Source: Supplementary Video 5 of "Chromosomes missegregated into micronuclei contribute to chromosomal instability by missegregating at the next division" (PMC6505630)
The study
The authors use PtK1 cells (a rat kangaroo kidney epithelial line) to follow chromosomes enclosed in micronuclei, small DNA-containing bodies separate from the main nucleus, when the cell next divides. To mark chosen chromatin, they made a line stably expressing histone H2B fused to photoactivatable GFP, which fluoresces green only where it has been illuminated with violet/near-UV light.

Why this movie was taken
It is a preliminary control for the marking method. The cell has no micronucleus, and its entire nucleus was photoactivated in prophase. Whether this cell had earlier drug treatment is not stated. Three panels show the same field: left, phase contrast; middle, GFP fluorescence (activated H2B, so chromatin); right, overlay with phase contrast in red and GFP in green. Near-simultaneous images were taken every 5 min with a 60x objective; the printed clock runs from 0 to 120 min. A scale bar is drawn, but its length is not known from the text available.

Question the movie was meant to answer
How do the chromosomes behave during division after the H2B in the whole nucleus has been photoactivated?

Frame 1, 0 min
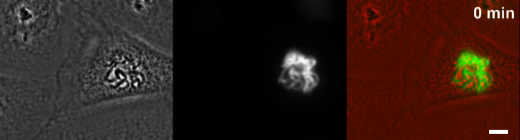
This PtK1 cell is entering mitosis with its replicated genome already packed into discrete chromosomes. PtK1 cells suit this work because they carry only about a dozen large chromosomes and stay fairly flat as they divide. Normally, once the nuclear envelope breaks down, spindle microtubules capture the kinetochores and bring the chromosomes to the cell equator. The spindle checkpoint delays anaphase until the kinetochores are attached; sister chromatids then part, and cytokinesis splits the cell.

H2B is a core nucleosome histone that exchanges slowly, so photoactivated H2B-GFP should stay with the chromatin it marked. The experiment probes whether chromosomes lit this way, with violet light that could itself damage DNA, still congress, segregate and rebuild nuclei. Without a micronucleus, this cell shows how the main chromosome set behaves.

At present the chromosomes are thick, looping threads, resolved both by phase contrast and by H2B, with chromatin-free gaps between them. They are neither aligned nor separated, which fits late prophase. The set's lobed outline and the lack of a clear nuclear rim suggest that the envelope may be breaking down, though nothing here labels it. Activated H2B is essentially confined to this cell's chromatin, so the mark is selective.

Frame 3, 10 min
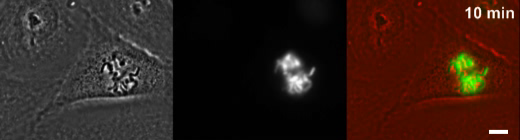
The cell has most likely passed nuclear envelope breakdown into prometaphase, with its chromosomes now being moved by a forming spindle. The single tangle of threads first loosened, by 5 min, and then gathered into two groups with a chromatin-poor gap between them, still bridged on one side, while single arms project outward. This is not anaphase: no metaphase plate formed beforehand, and the groups are irregular rather than matched sets of sisters.

In PtK cells, early chromosomes often attach to the nearer pole first and cluster there until their sister kinetochore captures microtubules from the other pole. That could produce these two groups. Alternatively, the growing spindle may be pushing chromosomes aside from the gap. Microtubules and poles are unlabelled, so the frames cannot decide.

The chromosomes also look shorter and stubbier, consistent with continuing condensation. Activated H2B has moved with them and shows no obvious spread into the cytoplasm, so the mark is holding, and the violet exposure has not blocked entry into this stage.

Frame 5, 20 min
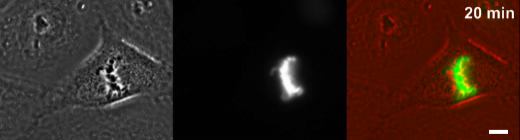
The chromosomes have congressed to the spindle equator, bringing the cell to late prometaphase or metaphase. Most of the alignment was fast: by 15 min the two groups had merged into one compact plate, which at 20 min is only slightly more bowed. Attached sister kinetochores are probably being pulled toward opposite poles, while motors on the chromosome arms help push them to the middle. A thin arm extends to one side and chromatin is splayed at the plate ends; long PtK arms often trail like this with their kinetochores aligned, but an incompletely attached chromosome is possible. Sisters remain together, as expected while the checkpoint is unsatisfied.

The plate lies along the line that joined the two earlier groups, so pole-side clustering now looks less likely than chromosomes displaced around the spindle, unless the spindle rotated.

H2B looks brighter because chromatin is stacked edge-on. The cell's margins have drawn in and become more refractile, suggesting partial mitotic rounding.

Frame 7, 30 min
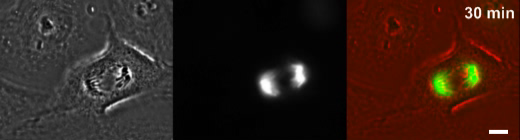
The cell has entered anaphase: its sister chromatids have separated and moved toward opposite poles as two sets. By 25 min the compact plate had broadened into a thicker, looser band of threads, most likely sisters just starting to part, though a tilted plate could look similar. By 30 min a clear gap separates the sets, so most of the movement took under 5 min. Anaphase implies that the checkpoint was satisfied, letting the APC/C trigger securin destruction and separase cleave cohesin. Kinetochores then lead as their microtubules shorten, while arms trail toward the midzone, as the streaks facing the gap show.

No chromosome or bridge is visible in the gap, so the arm projecting at 20 min did not become an obvious laggard. The sets separated roughly across the former plate, further weakening pole-side clustering at 10 min. Both sets carry activated H2B, as expected when marked chromatin is shared between sisters. No cleavage furrow is evident yet.

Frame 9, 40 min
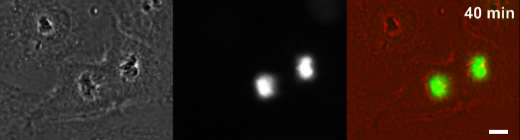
The cell has passed through late anaphase and is probably entering telophase. The sister sets kept moving apart, but more slowly after 35 min, while trailing arms drew in and each set became a compact mass, leaving only a small nub facing the midzone on one. Shortening kinetochore microtubules probably reeled the arms in. The outer faces of the sets also moved apart, which fits spindle elongation by sliding midzone microtubules, but the poles are unlabelled.

No H2B-marked chromosome or bridge remains between the sets, strengthening the case for clean segregation, although weak threads could be missed beside such bright chromatin. Nuclear envelope reassembly may have begun, but no rim is resolved.

One cell margin, already concave in metaphase as the cell drew in, curved further inward beside the midzone by 35 min, and by 40 min the opposite margin shows a small refractile kink facing it. These are probably the two sides of an early cleavage furrow driven by RhoA-dependent actomyosin; the earlier concavity shows that curvature alone is not proof. Division is far from complete. The refractile margins then faded while the neighbouring cell kept its contrast, so this cell is probably flattening again, though a local focus change could contribute.

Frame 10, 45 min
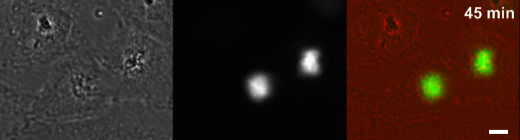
The daughter chromosome sets are now most likely decondensing in telophase while the cell between them is probably being pinched by a furrow. Each H2B mass has become broader, dimmer at its core and softer at its edge, and phase contrast shows finer granules in place of solid dark clumps. Loss of Cdk1 activity and mitotic phosphorylation probably lets the chromatin loosen as the nuclear envelope reforms around it, although no rim is resolved. The summed H2B signal did not fall, so looser packing explains the dimming better than bleaching; a focus shift could mimic part of the change, especially in the more diffuse set.

Separation has sped up: the distance between the sets grew by nearly 30% in 5 min, about two and a half times the previous step. Chromosome arms were already drawn in, so this more likely reflects late spindle elongation or the future daughters spreading and pulling apart.

A short faint line slants inward from one margin beside the midzone, and a small refractile spot marks the opposite margin. They are probably the facing sides of the furrow, slightly closer together than at 40 min, with the cell still wide between them. No H2B-marked bridge or laggard is visible.

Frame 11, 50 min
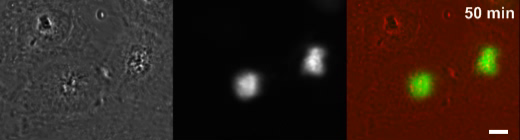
The cell is probably in mid-cytokinesis, with its cleavage furrow cutting in mainly from one side while the daughters pull apart and their chromatin loosens. Two small refractile bodies now face each other across the midzone in phase contrast: one almost midway between the chromatin sets, the other near the opposite cell margin. They are about a third closer together than the paired marks at 45 min, and nearly all of that approach came from the first. The furrow's two edges, drawn in by actomyosin, explain this better than a midbody, which would be a single body. Membrane and myosin are unlabelled, so this remains an inference. Neither body carries visible H2B, so trapped chromatin is unlikely.

The sets separated by roughly another quarter, slightly faster than in the previous interval, but one moved more than twice as far as the other, while the unmarked neighbour stayed put. That unevenness favours spreading and traction by the daughters over late spindle elongation, although both may contribute. Both sets dimmed and enlarged with little change in total H2B, which fits decondensation. The farther-moving set is rounder and blurred, perhaps from focus; the other is indented on the side away from its sister.

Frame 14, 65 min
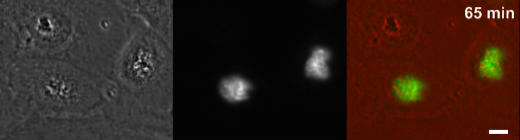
Furrow ingression has probably reached its end, and the two daughters are spreading while their nuclei swell. The paired refractile furrow edges were less than half as far apart by 55 min as at 50 min, and by 65 min a single small round body remains. It lies off the line joining the nuclei, near the margin that hardly moved, so the furrow apparently closed lopsidedly. A narrow bridge with a midbody could now lie there; abscission is unproven.

Separation slowed at once: the nuclei moved apart by only about a fifth in 15 min, again mostly by one daughter. Separate margins now outline each daughter in phase contrast. In other cells, daughters exert traction as they respread and move apart after furrowing (PMC9730121), which fits this better than spindle force.

Both nuclei widened, and the farther-moving one's smooth H2B became mottled, mostly by 55 min. Sharper focus may contribute, but the widening, with total H2B nearly unchanged, fits chromatin unfolding as a reformed envelope imports proteins. That nucleus also gained a notch facing its sister between 55 and 65 min, having looked round before; the other keeps its outward-facing dent. Uneven chromosome packing or a centrosome could cause either. No micronucleus or H2B bridge is visible.

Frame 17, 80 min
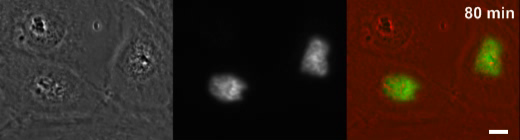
The daughters are settling into early G1: their nuclei are still enlarging while their separation nearly stops. The nuclei moved apart by less than a tenth in 15 min, and the unmarked neighbour shifted about as far as either nucleus, so field drift explains part of their displacement. The daughters have probably spread about as far as their contacts allow.

Both nuclei lengthened steadily, by about a fifth in the one whose notch faced away from its sister and by about a seventh in the other, and their areas grew by roughly a third and a sixth. The outward-facing notch is shallower by 80 min, while the sister-facing one persists. H2B dimmed in both, yet its total per nucleus barely fell, so the same marked chromatin is spreading over a larger nucleus rather than losing its mark. Import-driven swelling may smooth one dent while something, perhaps a centrosome, holds the other.

The neighbour's nucleus contains a large dark body, probably a nucleolus. The daughters show only small dark foci, possibly nucleoli starting to reform. Fine cell margins now converge on the refractile body, so it may be a midbody remnant or simply a junction; abscission remains unresolved.

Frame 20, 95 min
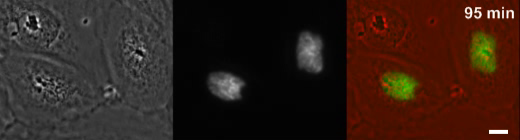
The daughters have stopped moving apart and are consolidating as neighbouring early-G1 cells. The nuclei end slightly closer together than at 80 min, and most of the displacement of the nucleus whose notch faced away matches that of the unmarked neighbour, so it is probably field drift.

Nuclear growth continues but is slowing. That nucleus lengthened by about a tenth, became more evenly wide and its long axis swung by roughly 15 degrees, mostly by 85 min; part of this is a change of outline rather than rotation. The other grew by about a tenth in area and kept its sister-facing notch, which looks deeper, though sharper focus could produce that. H2B texture remains recognisable between frames: chromatin is now rearranging little, even as slow decondensation and nuclear import probably continue. A dark central body in the first nucleus stands out more, but it lies over chromatin as bright as its surroundings, so calling it a nucleolus is premature.

Cell margins became clearer, probably as junctions and edges are remodelled, though the neighbour also sharpened, so focus contributes. The refractile body enlarged where these margins meet, without visible H2B. Membrane ruffling around a midbody remnant could explain this; abscission remains unresolved.

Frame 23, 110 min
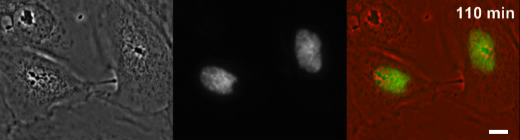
The daughters are probably still joined by an intercellular bridge, which is now being drawn out between them. The compact refractile body opened by 100 min into a short strand, which kept lengthening until a thin dark line crossed the gap at 110 min. A small dense focus stays at the end nearest the daughter with the smoother nucleus, and could be the midbody. This makes the junction or detached remnant suggested earlier less likely. A retraction fibre remains possible, and abscission is not visible.

The nuclei moved apart by only about 5%, so cell-edge movement explains most of the stretching: the notched daughter's margins draw in and taper toward the strand, probably through actomyosin contraction and traction. In other cells, abscission often follows furrowing by an hour or more, as ESCRT-III cuts beside the midbody.

The strand carries no visible H2B, which argues against trapped chromatin. Both nuclei keep their shape and H2B texture, the sister-facing notch included, so chromatin reorganization is now slow.

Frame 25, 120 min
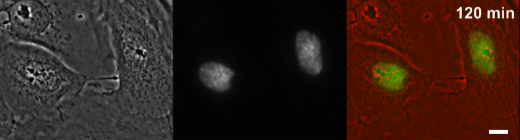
The daughters end the movie as two spreading cells, probably still tethered by a taut intercellular bridge. The strand stayed straight and lengthened further, mostly by 115 min, while the nuclei moved scarcely farther apart: the notched daughter's edge drew back instead. The dense focus, a likely midbody, stayed against the smoother daughter. No break appears, so abscission was not seen. In other cells, tension on the bridge delays abscission (PMC9730121). A second, lower membrane edge, faint before, is now distinct across the same gap, probably a web or retraction fibre left as the margins withdraw.

The notched nucleus became slightly shorter and broader and its notch shallower; continued swelling or relaxing pull could explain this. Phase-dark foci persist, and a dimmer H2B area lies near one in this nucleus, compatible with a reforming nucleolus; the largest focus in the smoother nucleus still lies over bright H2B.

Overall, the marked chromosomes aligned, segregated and rebuilt two H2B-positive nuclei without a visible micronucleus or chromatin bridge. In this cell, photoactivation did not prevent division; subtler DNA damage cannot be judged.

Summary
A dividing cell condenses its replicated chromosomes, aligns them on a spindle, separates the sisters and rebuilds two nuclei. At 0 min this PtK1 cell held thick, unaligned chromosome threads, consistent with late prophase. By 10 min the chromosomes lay in two irregular groups, which merged into a compact plate by 15 min. The plate loosened at 25 min and sister sets were clearly apart at 30 min, so anaphase began between about 20 and 30 min, probably before 25, presumably after the spindle checkpoint was satisfied and cohesin was cleaved. Trailing arms drew in by 40 min. From 40 to 55 min two facing margin marks closed on each other, mainly from one side, probably as a lopsided cleavage furrow. Meanwhile the H2B masses broadened and softened as chromatin decondensed, and the daughters separated fastest between 40 and 50 min, then more slowly, probably by spreading. Nuclei enlarged through about 95 min and then changed little in size. From 100 to 120 min a probable intercellular bridge stretched between the daughters. Spindle, envelope and actomyosin were unlabelled, so their roles are inferred.

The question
The movie answers this clearly for one cell at the level of whole chromosome sets. Chromosomes carrying photoactivated H2B congressed (15–20 min), separated into two sets without a visible laggard or bridge (30–40 min), and decondensed into two H2B-positive nuclei without a visible micronucleus (50–120 min). The mark stayed on chromatin and passed to both daughters, so it can follow chromosomes through division. H2B dimmed later mainly because nuclei grew: from 45 to 120 min their areas rose about 1.6- and 2.3-fold, while the summed signal per nucleus fell only about 20% and 10%, leaving room for slight bleaching. In another marked cell of the study, lagging chromatin between the sets is easily seen in the H2B signal, so a whole laggard here should have shown. The answer is partial for safety: this movie has no unilluminated control, individual chromosomes cannot be counted, and faint fragments or DNA damage could be missed. With no micronucleus present, it shows nothing about micronuclear chromosomes.

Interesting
First, chromosomes formed two groups around a chromatin-poor gap at 10 min, then aligned within 5 min. The forming spindle may have pushed them aside; pole-side clustering is less likely because anaphase ran roughly across the line joining the groups. Confidence is moderate. Labelling tubulin, centrosomes and kinetochores with imaging every few seconds would test this.

Second, the sister nuclei differed in shape: an outward-facing dent, present by 45–50 min, had shallowed by 80 min, while a sister-facing notch became visible only at 55–65 min and remained slightly visible at 120 min. Uneven chromosome packing or a centrosome pressing on the nucleus could explain this. The difference is clear, its cause a guess, and focus blur may have hidden the second notch earlier. Lamin and centrosome markers, with microtubule depolymerisation after mitosis, would help.

Third, the furrow apparently closed off-centre, near one margin, and from that region a strand lengthened from 100 to 120 min with a dense focus beside one daughter, possibly a midbody on a still uncut bridge. Two other PtK1 cells in the study, one of them not photoactivated, also furrowed lopsidedly, so this need not come from the marking. Confidence is moderate; a retraction fibre is possible. Tubulin, membrane and ESCRT-III markers, with longer imaging, would identify the strand and time abscission.

